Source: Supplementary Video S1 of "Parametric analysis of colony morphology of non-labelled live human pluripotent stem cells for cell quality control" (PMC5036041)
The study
The authors image living, unlabelled human pluripotent stem cell colonies automatically, measure their shape with many parameters, and compare a parent iPSC line, 201B7, with a subclone, 201B7-1A, that carries an extra chromosome 12.

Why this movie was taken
It is the time course of the parent line 201B7; a companion movie shows the subclone. Top panel: raw phase contrast, no dye or reporter. Bottom panel: the same field with coloured regions marking the areas the software recognised as colonies. The colours are a computed overlay, not fluorescence; they seem to tell separate objects apart, but the paper does not give a colour key. Images come from an automated incubator microscope (BioStation CT, 4x), with tiles merged into larger fields. The printed clock counts whole days, from 0day to 1days in the frames supplied; whether day 0 is seeding or the start of imaging is not stated. The methods give an 8 h interval, but it is unsure that this applies here. No scale bar is visible.

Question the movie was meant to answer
How do the size, outline and edges of 201B7 colonies change over time, and which areas does the software recognise as colonies?

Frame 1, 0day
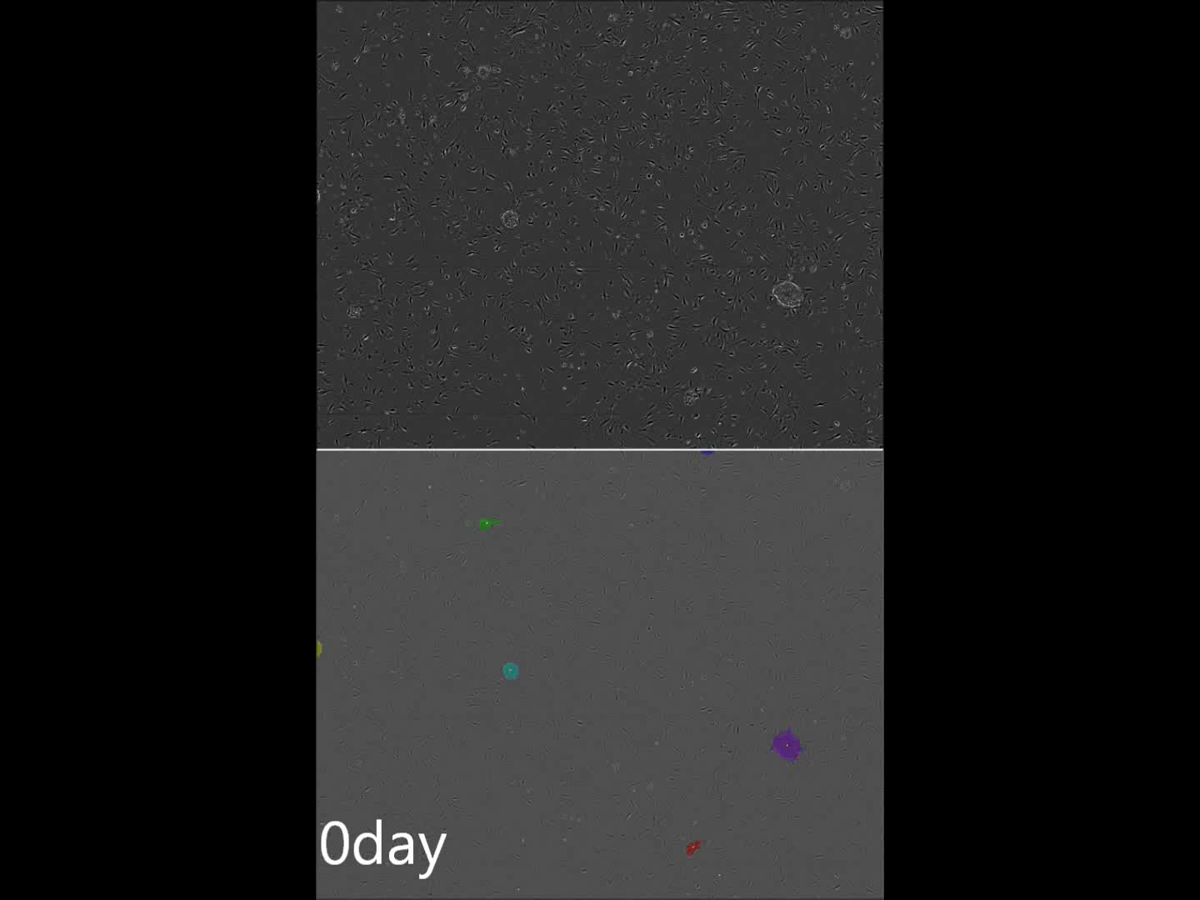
Human iPSCs of the parent line 201B7 live as epithelial colonies: E-cadherin junctions hold neighbours together, and actomyosin tension, especially along the rim, tends to keep the outline compact. From other work, colonies enlarge by division and by spreading and fusing, while isolated cells survive poorly; a loosened or ragged edge can accompany differentiation, though also migration or poor attachment. The experiment asks how colony size and outline develop in this line, as a reference for the subclone with an extra chromosome 12, a gain that in other lines often favours growth.

At day 0 the colonies are few, small and far apart, so most have room to expand without contacting one another. The largest and one smaller colony are rounded, with bright phase borders suggesting tightly packed, perhaps still thick, clumps of cells. Between them lie many separate spindle-shaped cells, probably feeder fibroblasts, whose elongated form contrasts with the cohesive iPSCs.

The software marks six objects, two cut by the field edge. It leaves the spindle cells unmarked, but also some small clusters that may be young colonies or debris. The largest colony's mask is more jagged than its phase border, so that roughness need not mean cell protrusions.

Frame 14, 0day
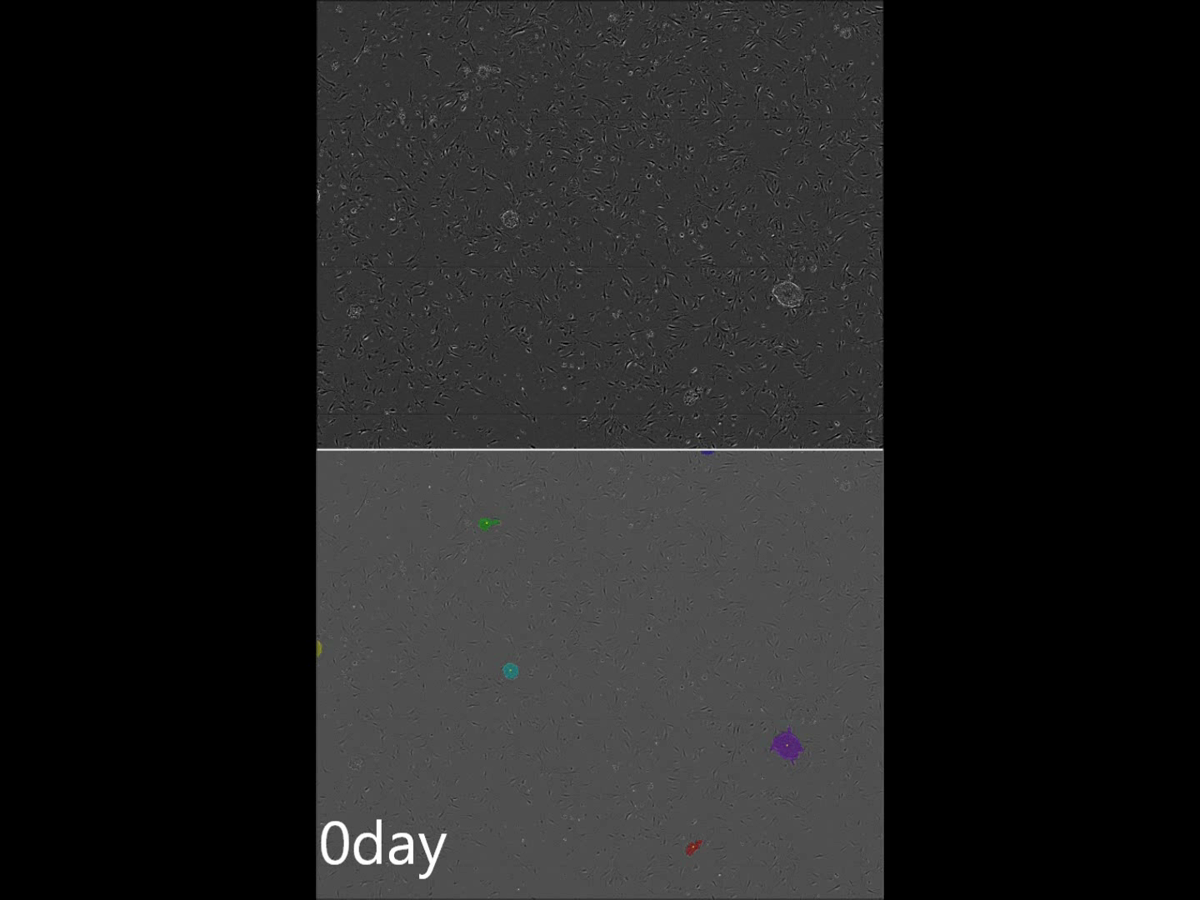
The colonies show no growth, spreading or fusion here: the same six marked objects keep their size, outline and spacing. This is probably not real quiescence. The spindle-shaped cells between the colonies also keep their positions and shapes, whereas fibroblast-like cells in culture usually shift and re-extend within hours, and even growth-arrested feeders keep moving. Most likely little or no culture time has passed and one day-0 image is being held, with the slightly crisper cell texture coming from video compression. The interval therefore says nothing about the division rate or edge tension of 201B7, and these outlines remain the baseline for later growth.

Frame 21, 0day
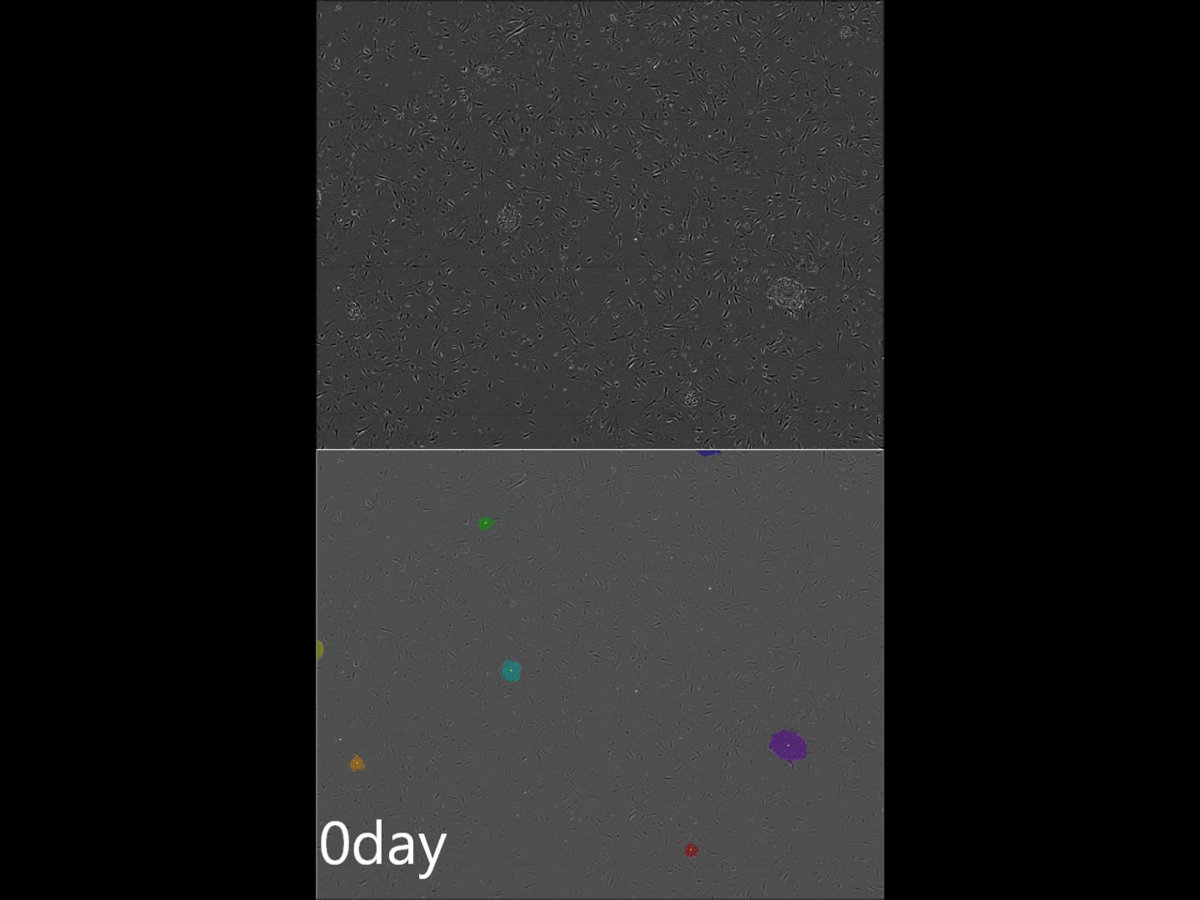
The colonies are now flattening and spreading on the feeder layer. The largest and the rounded smaller colony cover more area, and their bright phase rims have faded, leaving a granular texture in which single cells are easier to make out. That fits a thick clump settling into a thinner sheet: integrin adhesions and protrusions at the rim probably pull the edge cells outward against actomyosin tension, while E-cadherin junctions keep the group together. Division may add cells, but the loss of the rim suggests that flattening accounts for much of the gain.

The spindle-shaped cells have rearranged between the colonies, so real culture time has passed, which supports the earlier reading of a held image.

A small cluster already present at the start is now dense enough to be recognised as a colony, so it was probably not debris. Two other small colonies have lost the tails on their masks, which probably reflects neighbouring cells or debris no longer being included rather than shrinkage. No colonies have fused.

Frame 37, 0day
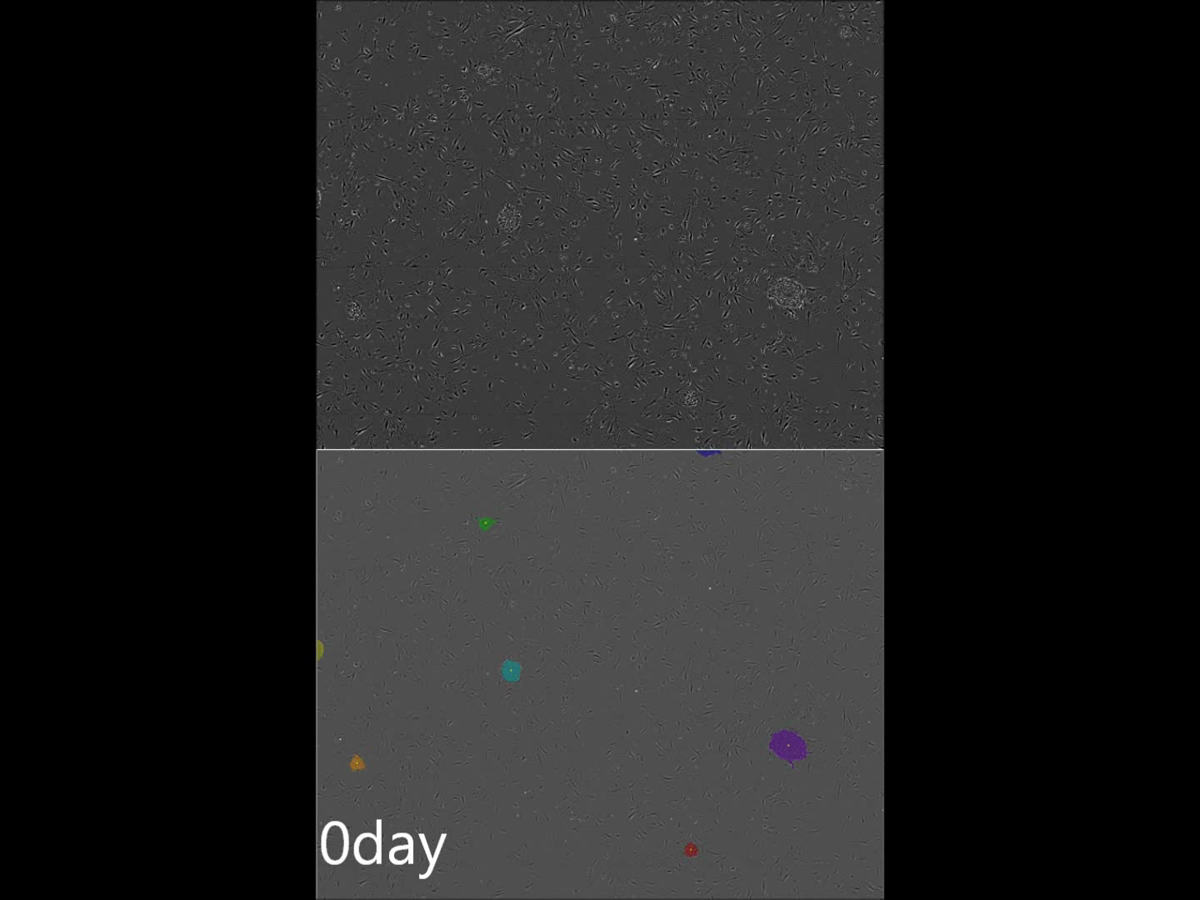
The colonies do not visibly spread, divide or fuse over this interval. The seven marked objects keep their outlines and spacing, and the spindle-shaped cells between them keep the same positions and orientations. Since those cells had rearranged when the colonies last spread, their complete stillness now points to the same recorded image being held rather than to the iPSCs pausing.

The flattening described before is therefore seen only as a jump between two recorded states. The movie cannot show whether the rim cells advanced steadily or in a burst, or how much cell division contributed. It also cannot show whether the thinner colonies have reached a balance between outward traction at the edge and the tension that keeps them compact. That needs the next recorded image, in which the largest colony's edge and the newly recognised small colony will be the most telling.

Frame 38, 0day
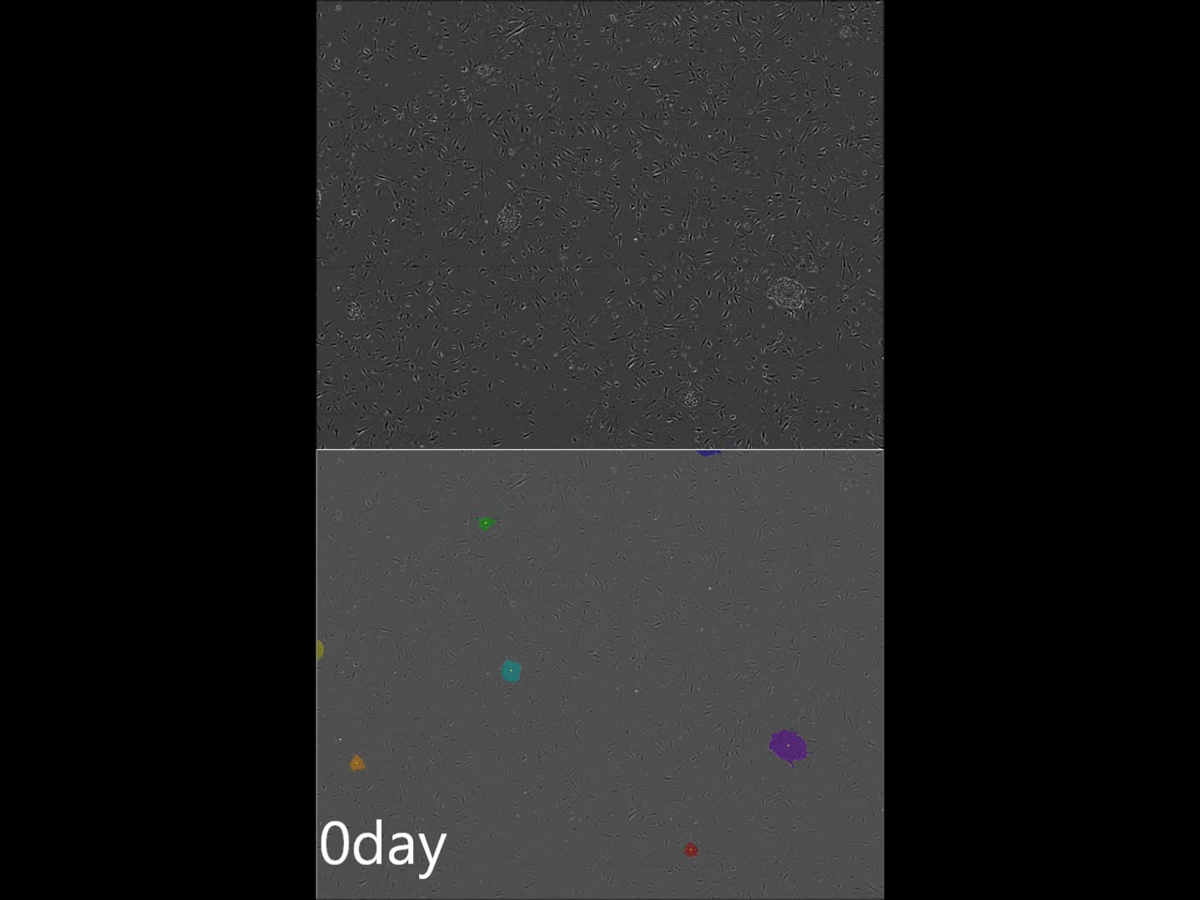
The iPSC colonies again show no spreading, division or fusion: all seven recognised objects keep their outlines, and the spindle-shaped cells around them have not shifted or turned. With even the motile cells fixed in place, this is most likely still the same recorded image, so it says nothing about whether 201B7 has paused or how fast it grows.

The held image does show a thin tail on the largest colony's mask, and a shorter one lay at the same sector of the rim in the first recording. Whatever makes it has therefore stayed with the colony from one recorded state to the next. It could be an iPSC protrusion, but it is more likely a spindle-shaped cell attached against the rim and counted with the colony, since the phase image shows a compact, rounded group with no obvious outgrowth there. Persistence alone does not make it a sign of loosening junctions or differentiation; that would need the tail to widen as cells leave the colony.

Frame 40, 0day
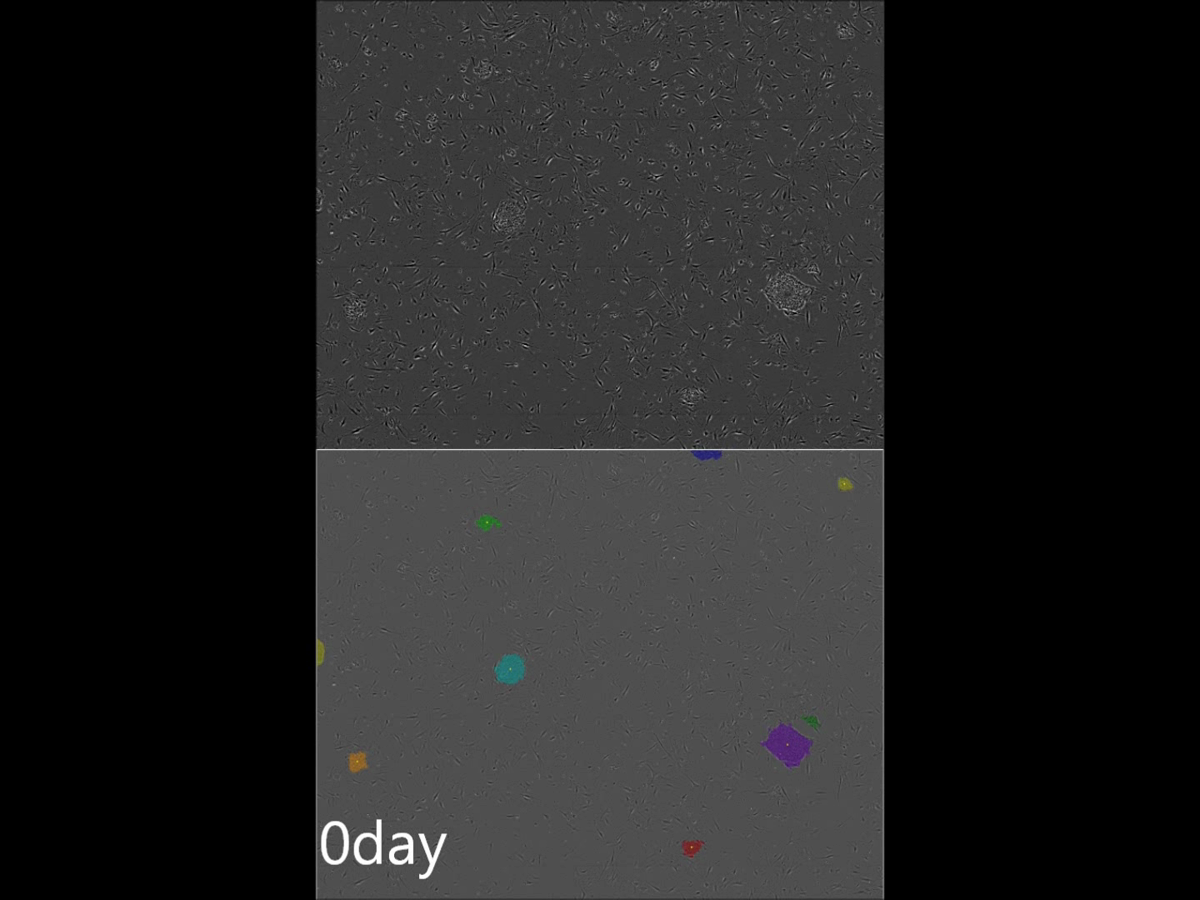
The colonies are expanding again, and the spindle-shaped cells have rearranged, so this is a new recorded state. The largest colony covers about 40% more area and the rounded mid-sized one about twice as much; the smaller ones have grown too. If recordings are 8 h apart, doubling is far more than division alone should give, since human ES cell colonies elsewhere double in about 19 to 29 h (PMC5339810). Outward spreading by edge cells therefore probably still dominates in the mid-sized colony even though its bright rim has already gone. Individual mitoses cannot be resolved here.

The mid-sized colony stays nearly round, as expected if rim tension and cell junctions pull evenly. The largest has become more angular, perhaps because some edge sectors advance faster or are constrained by neighbouring feeders. Its thin mask tail has gone, but the rim has advanced to about where the tail ended, so the attached cell may have moved or simply been overtaken.

Two clusters already visible in phase now count as colonies, so nine objects are marked. They were probably small, loose iPSC groups that have become large or dense enough to detect. One lies close beside the largest colony, making it a candidate for fusion, but the software still separates them.

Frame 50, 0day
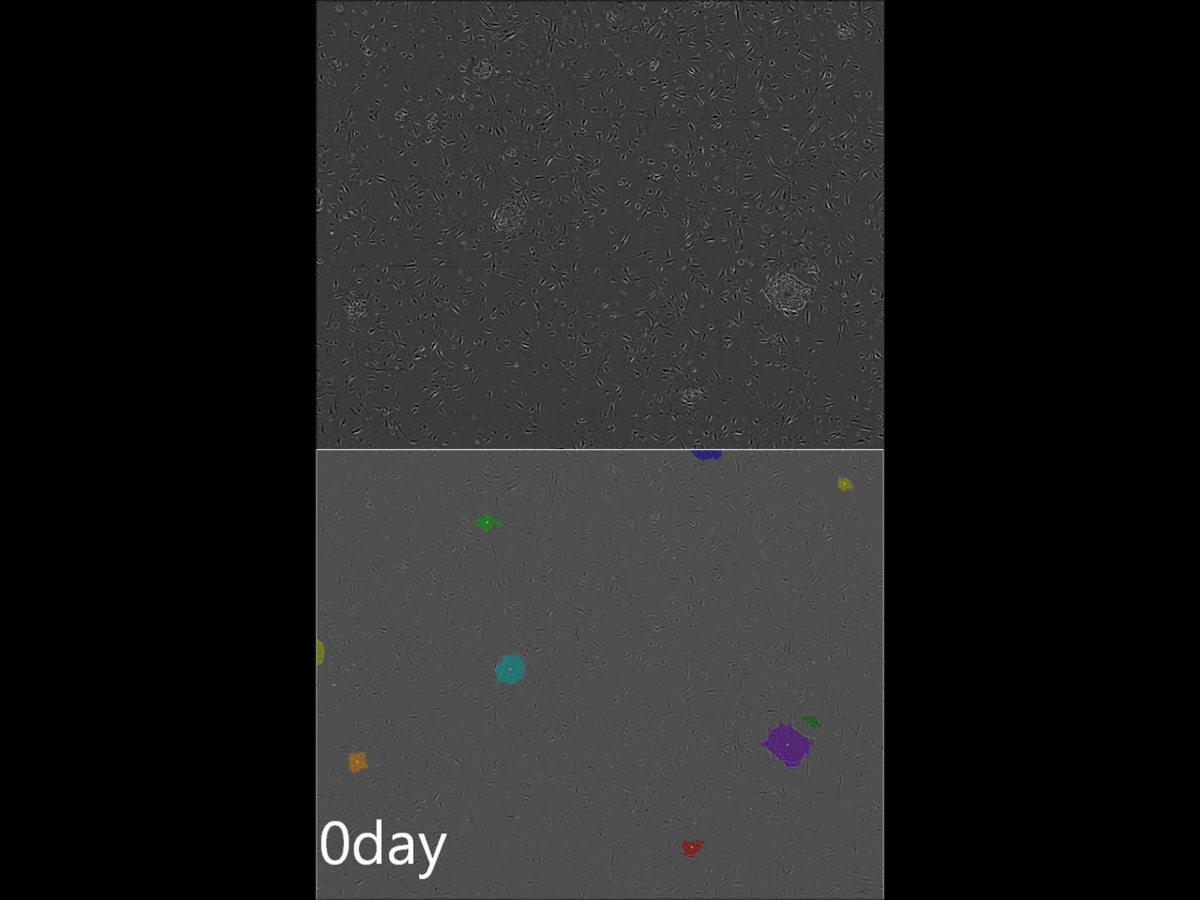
The colonies show no spreading, division or fusion over this interval. All nine marked objects keep their outlines, and the spindle-shaped cells hold the same positions and orientations, so this is most likely the same recorded image still being held rather than a pause in 201B7 growth.

The small cluster beside the largest colony is still separated from it by a narrow unmarked gap. If both are iPSC groups, fusion would require their edge cells to meet and form E-cadherin junctions, and nothing here shows that this has begun. The cluster could also be feeder cells crowded against the colony, since its mask is small and ragged; continued growth as a compact group would favour iPSCs.

The rise from six to nine objects since the start should not be read as new colonies being founded, because the added clusters were already visible in phase before the software recognised them.

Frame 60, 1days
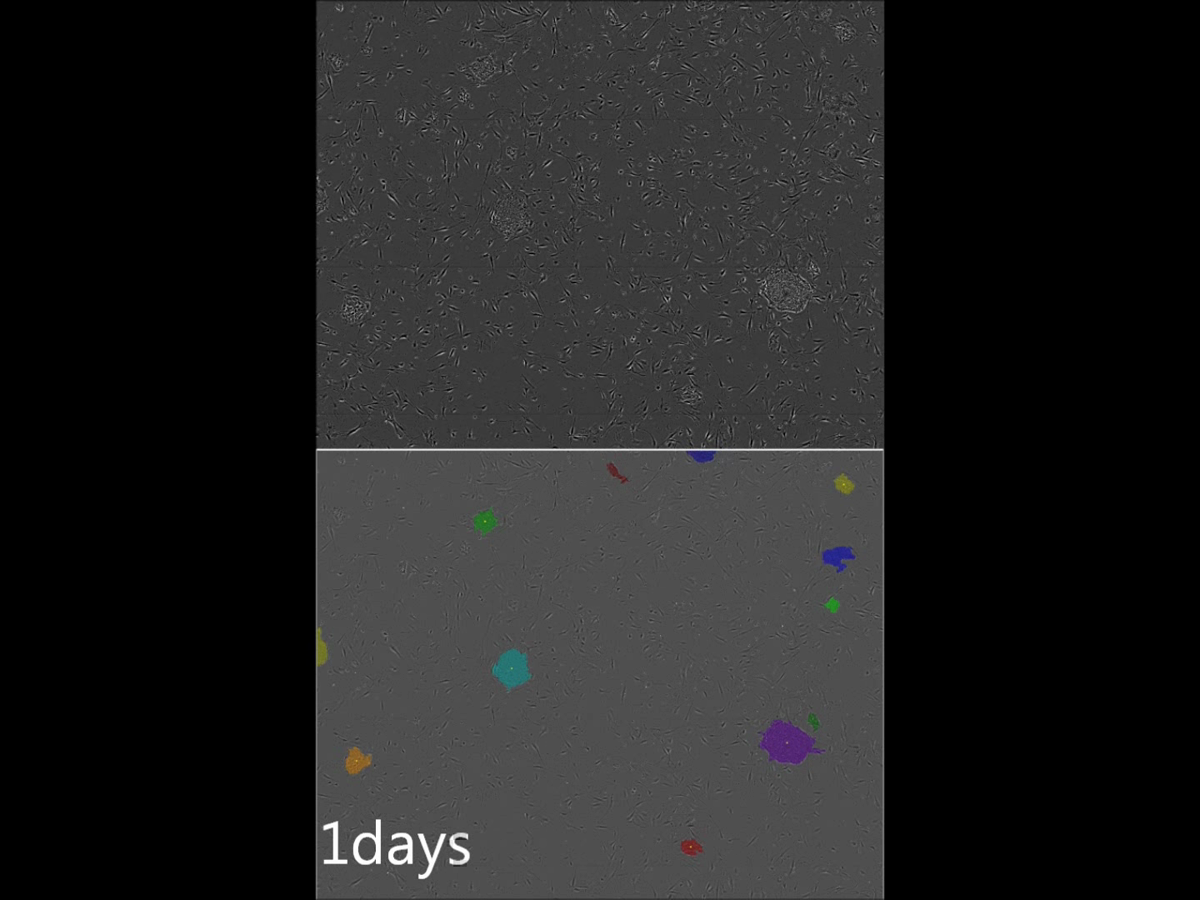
The colonies have expanded again by day 1, and the spindle-shaped cells have rearranged, so this is a new recording. It is the fourth distinct state seen, which fits the published 8 h interval. The largest colony covers about 30% more area, and its body is now a slightly longer oval, so its edge sectors are still advancing unevenly. The mid-sized colony gains nearly 50%. Its body remains about as wide as it is long, but its mask has gained corners, some probably where spindle-shaped cells touch the rim. Growth is not uniform: the lowest small colony has barely gained area.

The largest colony's new mask tail lies at a different place from the first, which favours a touching cell. Its small neighbour remains separate and its mask is no larger, which weakens the iPSC reading.

Twelve objects are now marked. Of the three additions, only the elongated one grows from a cluster already visible in phase, so it is the likeliest small iPSC group. The indented one is a coarse, irregular patch and the small compact one a rounded clump, and both lie where only separate spindle-shaped cells were seen before. An iPSC colony of that size should have had a visible forerunner, so they are more likely gathered feeders or drifting clumps of dead cells.

